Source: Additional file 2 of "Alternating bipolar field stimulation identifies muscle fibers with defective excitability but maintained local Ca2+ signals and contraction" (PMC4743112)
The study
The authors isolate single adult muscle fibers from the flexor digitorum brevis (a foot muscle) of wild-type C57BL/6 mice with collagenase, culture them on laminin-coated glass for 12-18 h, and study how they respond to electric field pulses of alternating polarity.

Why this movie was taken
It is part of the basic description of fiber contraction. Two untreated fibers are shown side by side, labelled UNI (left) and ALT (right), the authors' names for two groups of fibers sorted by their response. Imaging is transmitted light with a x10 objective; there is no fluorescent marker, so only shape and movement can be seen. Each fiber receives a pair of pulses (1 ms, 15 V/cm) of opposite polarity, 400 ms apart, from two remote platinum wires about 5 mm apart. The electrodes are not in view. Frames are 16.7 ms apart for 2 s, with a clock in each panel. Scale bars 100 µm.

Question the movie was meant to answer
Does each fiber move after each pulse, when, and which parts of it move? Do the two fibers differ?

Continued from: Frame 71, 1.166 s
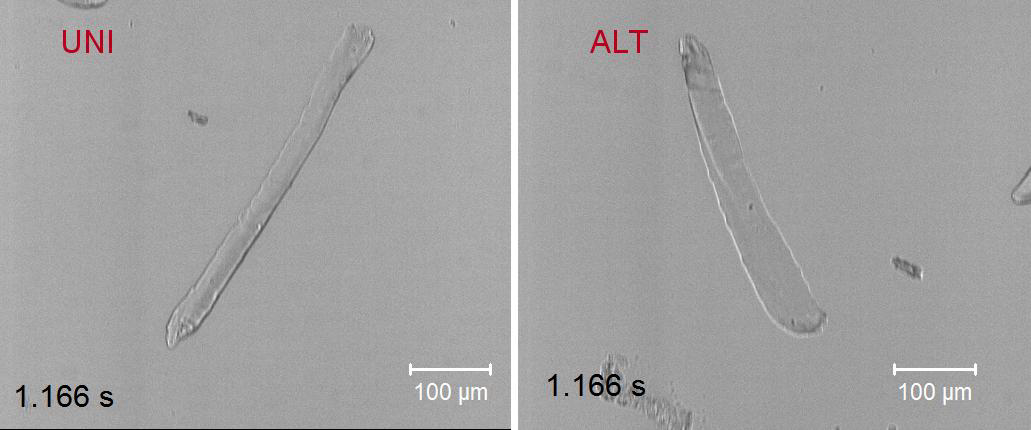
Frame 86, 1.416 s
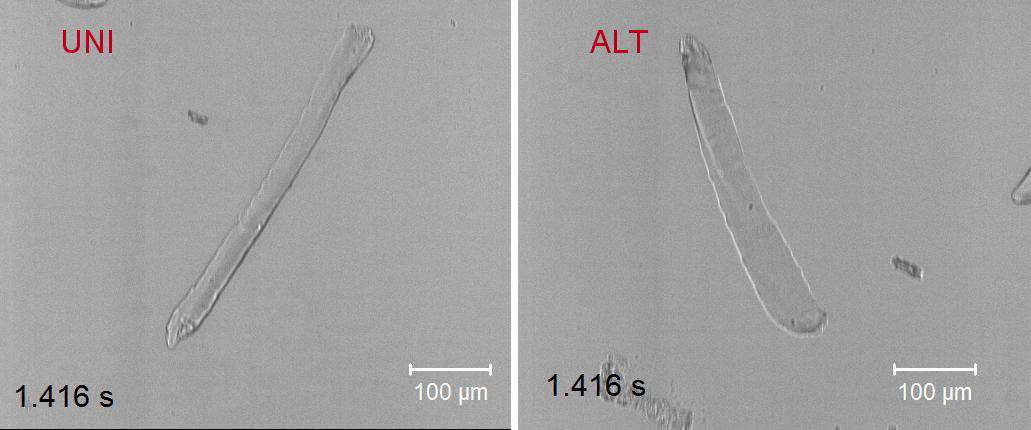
The UNI fiber remains at mechanical rest over these 250 ms; its ends, shaft and slight bend hold still. In the ALT fiber, the narrow half settles back by about half to one micrometer toward its starting position, while the broad end does not move. So slow and small a return is probably the last passive adjustment of the cell on its laminin. The interval is longer than either UNI twitch took to rise and recover most of its shortening, but no fast excursion appears in either cell at any time within it.

The quiet has now lasted about 800 ms since the presumed second pulse. Neither fiber shows a late after-contraction or slow contracture, so calcium near the myofilaments probably stays below the level at which troponin lets cross-bridges pull. That is as true of the ALT fiber's end regions as of the UNI fiber, which suggests that the two differ in how a pulse activates them rather than in their ability to stay relaxed afterward.

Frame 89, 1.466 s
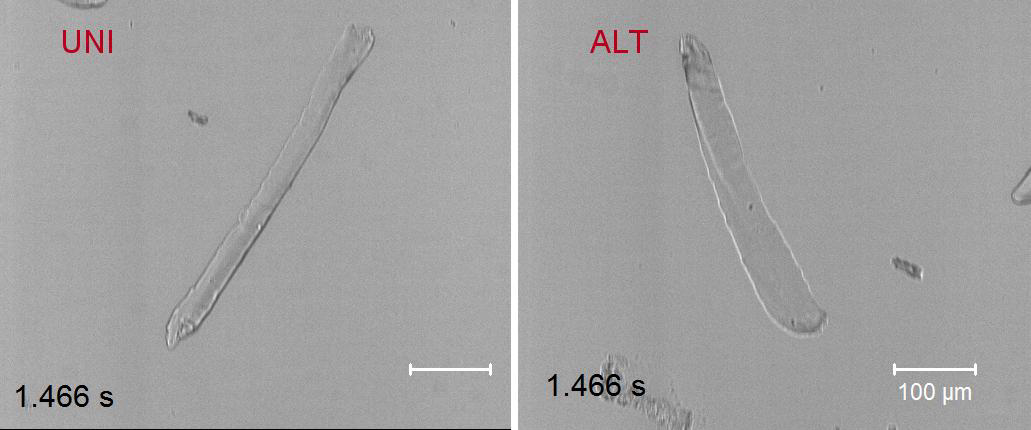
Both fibers remain at mechanical rest over these 50 ms. The UNI fiber's two ends, shaft and slight bend hold their positions, and the ALT fiber's narrow end, mid-shaft and broad end do the same, with no movement beyond frame-to-frame noise. A UNI twitch rises to near its peak within about 50 ms, so the onset of another contraction would have shown here.

The quiet now extends to roughly 870 ms after the presumed second pulse. This is more than twice the spacing of the pair, and it also covers 1.4 s, when a further pulse would have fallen had the train continued. Cross-bridges therefore probably stay inhibited by calcium-poor troponin in both cells. Without a stimulus, the stillness adds nothing new about why the UNI fiber shortens from both ends while the ALT fiber moves only slightly near its ends.

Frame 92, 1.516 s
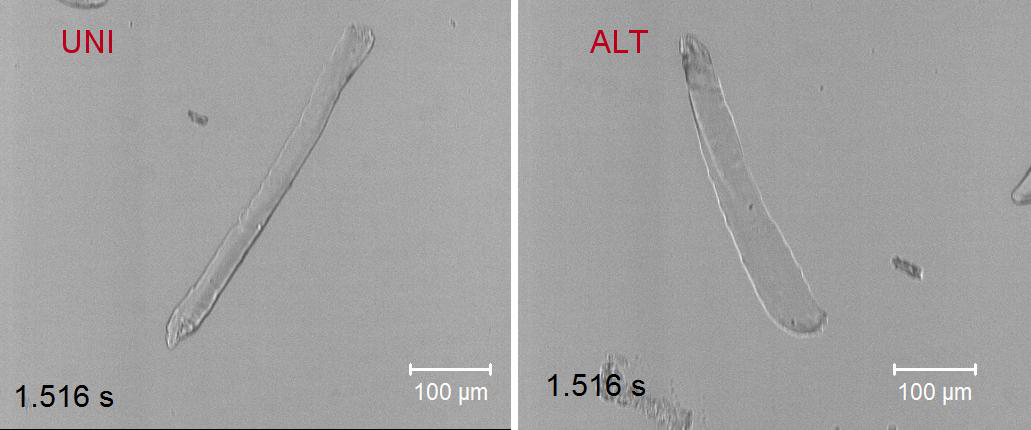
Both fibers stay at mechanical rest over these 50 ms. The UNI fiber's two ends, shaft and slight bend do not move, and neither do the ALT fiber's narrow end, mid-shaft and broad end, so no sarcomere shortening large enough to resolve has taken place in either cell.

The quiet has now lasted about 900 ms since the presumed second pulse. Troponin is probably still calcium-poor and cross-bridges inhibited in both cells, with titin and the laminin attachments holding their resting lengths. This only extends the evidence that neither cell contracts without a pulse. It adds nothing on why the ALT fiber's activated end changed with polarity, because only a stimulus tests that.

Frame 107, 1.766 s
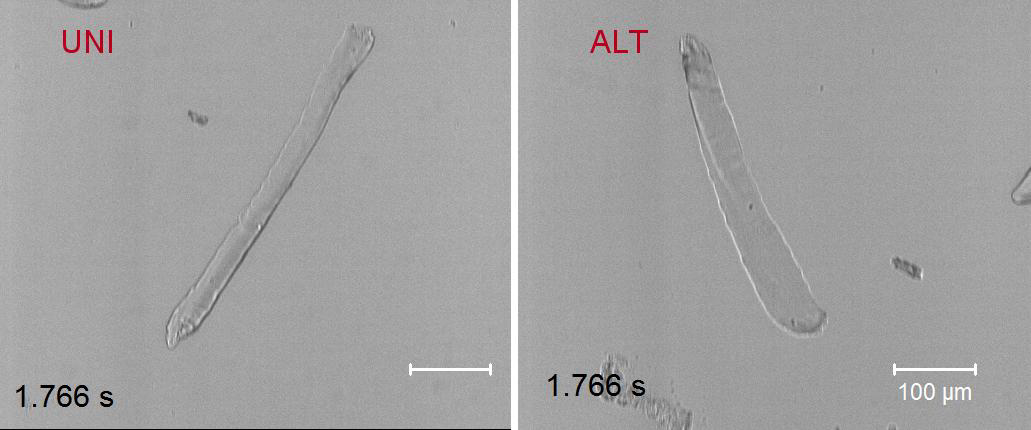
Both fibers remain at mechanical rest over these 250 ms. The UNI fiber's two ends, shaft and slight bend hold their positions throughout, as do the ALT fiber's narrow end, mid-shaft and broad end, with no movement beyond frame-to-frame noise. Either UNI twitch would have risen and largely recovered within this time, and no such excursion appears.

The quiet now extends to almost 1.2 s after the presumed second pulse. Both cells therefore keep their resting lengths once the slow tail of relaxation is over, probably because SERCA holds calcium low enough for troponin to block cross-bridges. The ALT fiber's ends show neither delayed contraction nor further relengthening, so the local contraction of each end looks fully reversible at this resolution. Without a pulse, the stillness says nothing new about excitability.

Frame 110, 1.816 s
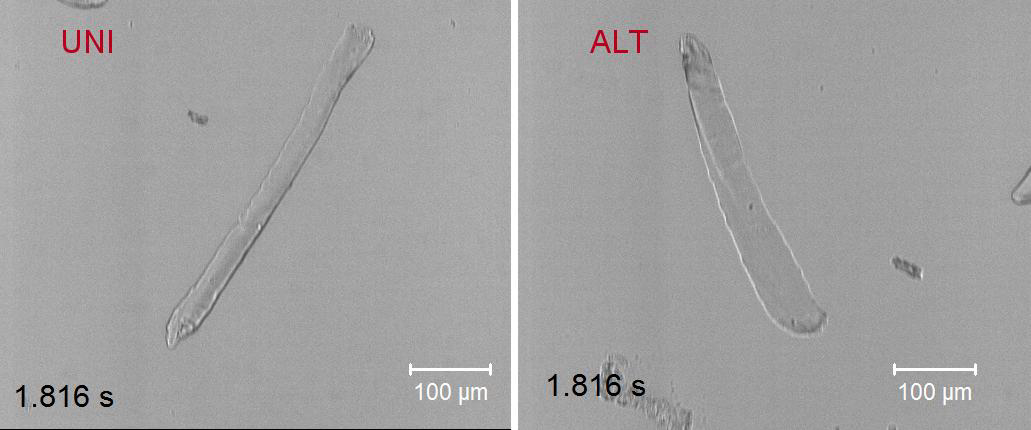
Both fibers remain at mechanical rest over these 50 ms. The UNI fiber's two ends, shaft and slight bend hold their positions, and neither the narrow end, mid-shaft nor broad end of the ALT fiber moves beyond frame-to-frame noise. Both cells have now been quiet at their resting lengths for about 1.2 s since the presumed second pulse, probably with calcium too low for troponin to release cross-bridge inhibition.

The interval also crosses 1.8 s, where another pulse would fall on a 400 ms rhythm. The UNI fiber was visibly shortening by 0.616 s after the second pulse, and it shows no such onset at 1.816 s, although one frame past that time is a thin test on its own. With no stimulus acting, the stillness adds nothing to the contrast between whole-cell twitches in the UNI fiber and small end movements in the ALT fiber.

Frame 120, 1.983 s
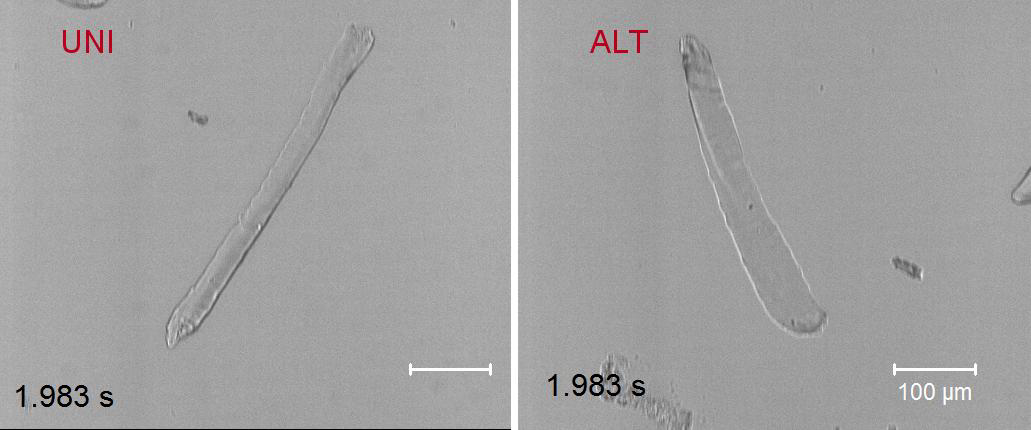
Both fibers end the recording at mechanical rest. Neither end nor the shaft of the UNI or ALT fiber moves over these 167 ms, so sarcomeres in both probably remain relaxed, with calcium too low for troponin to release cross-bridges. The stillness also completes the thin test at 1.8 s: a UNI twitch triggered then would have peaked and mostly recovered by now, so no effective pulse came.

Across the movie, the UNI fiber shortened from both ends by 9-10% after each of two presumed pulses, whatever the polarity, as expected of a propagated action potential. The ALT fiber contracted locally: its narrow end drew in by about 6-7 µm after the first pulse while the broad end held still, and its broad end retracted by 8-9 µm after the second, shifting the shaft and narrow end with it. That switch of ends favors local, field-driven activation of Cav1.1 without a propagated spike. The companion calcium recording, apparently of the same cells, agrees, with a rise along the whole UNI fiber both times but in only one ALT end per pulse. Membrane potential would still have to be measured to show directly that no spike propagates.

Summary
Each fiber couples membrane depolarization to force: Cav1.1 in the T-tubules opens RyR1, released calcium frees actin for myosin, and SERCA then removes the calcium. Both fibers rested until 0.183 s. By 0.217 s the UNI fiber was drawing in both ends, reaching 9-10% shortening near 0.250 s. It recovered most of this by 0.317 s, then crept back to rest by about 0.500 s. It repeated the cycle from about 0.600-0.616 s (about 9% at 0.633 s), as expected if either polarity triggers a propagated action potential.

The ALT fiber contracted at one end per pulse. Its narrow end drew in and bent by about 6-7 µm after the first pulse, with the broad end still. Its broad end retracted 8-9 µm after the second, pulling the narrow end about 5 µm and shifting the shaft 3-5 µm sideways. The authors' companion calcium movie, apparently of the same two cells on the same clock, shows calcium rising along the whole UNI fiber both times, but only in the ALT narrow end at 0.200 s and only in its broad end at 0.600 s. The UNI fiber was quiet from about 1.0 s; the ALT fiber settled by a last micrometer until about 1.4 s. No third contraction followed.

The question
Both fibers moved after each presumed pulse, near 0.2 and 0.6 s, and they clearly differ. In the UNI fiber both ends moved toward a nearly fixed middle, similarly each time. In the ALT fiber the narrow end moved first (0.217-0.250 s); after the reversal the broad end moved most (0.616-0.650 s) and dragged the rest. Movement alone would suggest that both ALT ends answered the second pulse; calcium shows that only one did. Timing is answered only partly, because pulses are unmarked and frames are 16.7 ms apart. The movie does not show why the fibers differ, and there is one fiber per group. In the authors' other movies, tetrodotoxin or sodium-free solution makes a UNI fiber's calcium rise at alternate ends, and returning sodium restores the uniform response, so the UNI pattern needs sodium-dependent action potentials. Why this untreated ALT fiber lacks them remains open.

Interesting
First, movement and activation part company. The ALT narrow end shifts after the second pulse with no rise in its own calcium, so it is probably pulled by the contracting broad end. I am fairly confident. Sarcomere-length imaging along the fiber should show active shortening only at the broad end. This matters for assays that score fibers by movement: work on such fibers selects cells that twitch to both polarities as firing action potentials [PMC10163276], a test this fiber could pass if any movement counted.

Second, the ALT fiber relaxes slowly: its broad end is half recovered only near 0.75 s, against about 0.69 s for the UNI fiber, although its calcium falls at least as fast. Weak elastic recoil against laminin drag therefore seems likelier than slow calcium removal. Confidence is moderate; weaker substrate adhesion should speed the ALT recoil.

Third, within the active ALT end, calcium rises more on one flank: the outer side of the curve after the first pulse, the inner side after the second. The narrow end bends toward the brighter flank at 0.217-0.317 s. The field may thus depolarize the part facing the cathode both along and across the cell, but field direction is not shown. Rotating the field should move the active flank predictably.

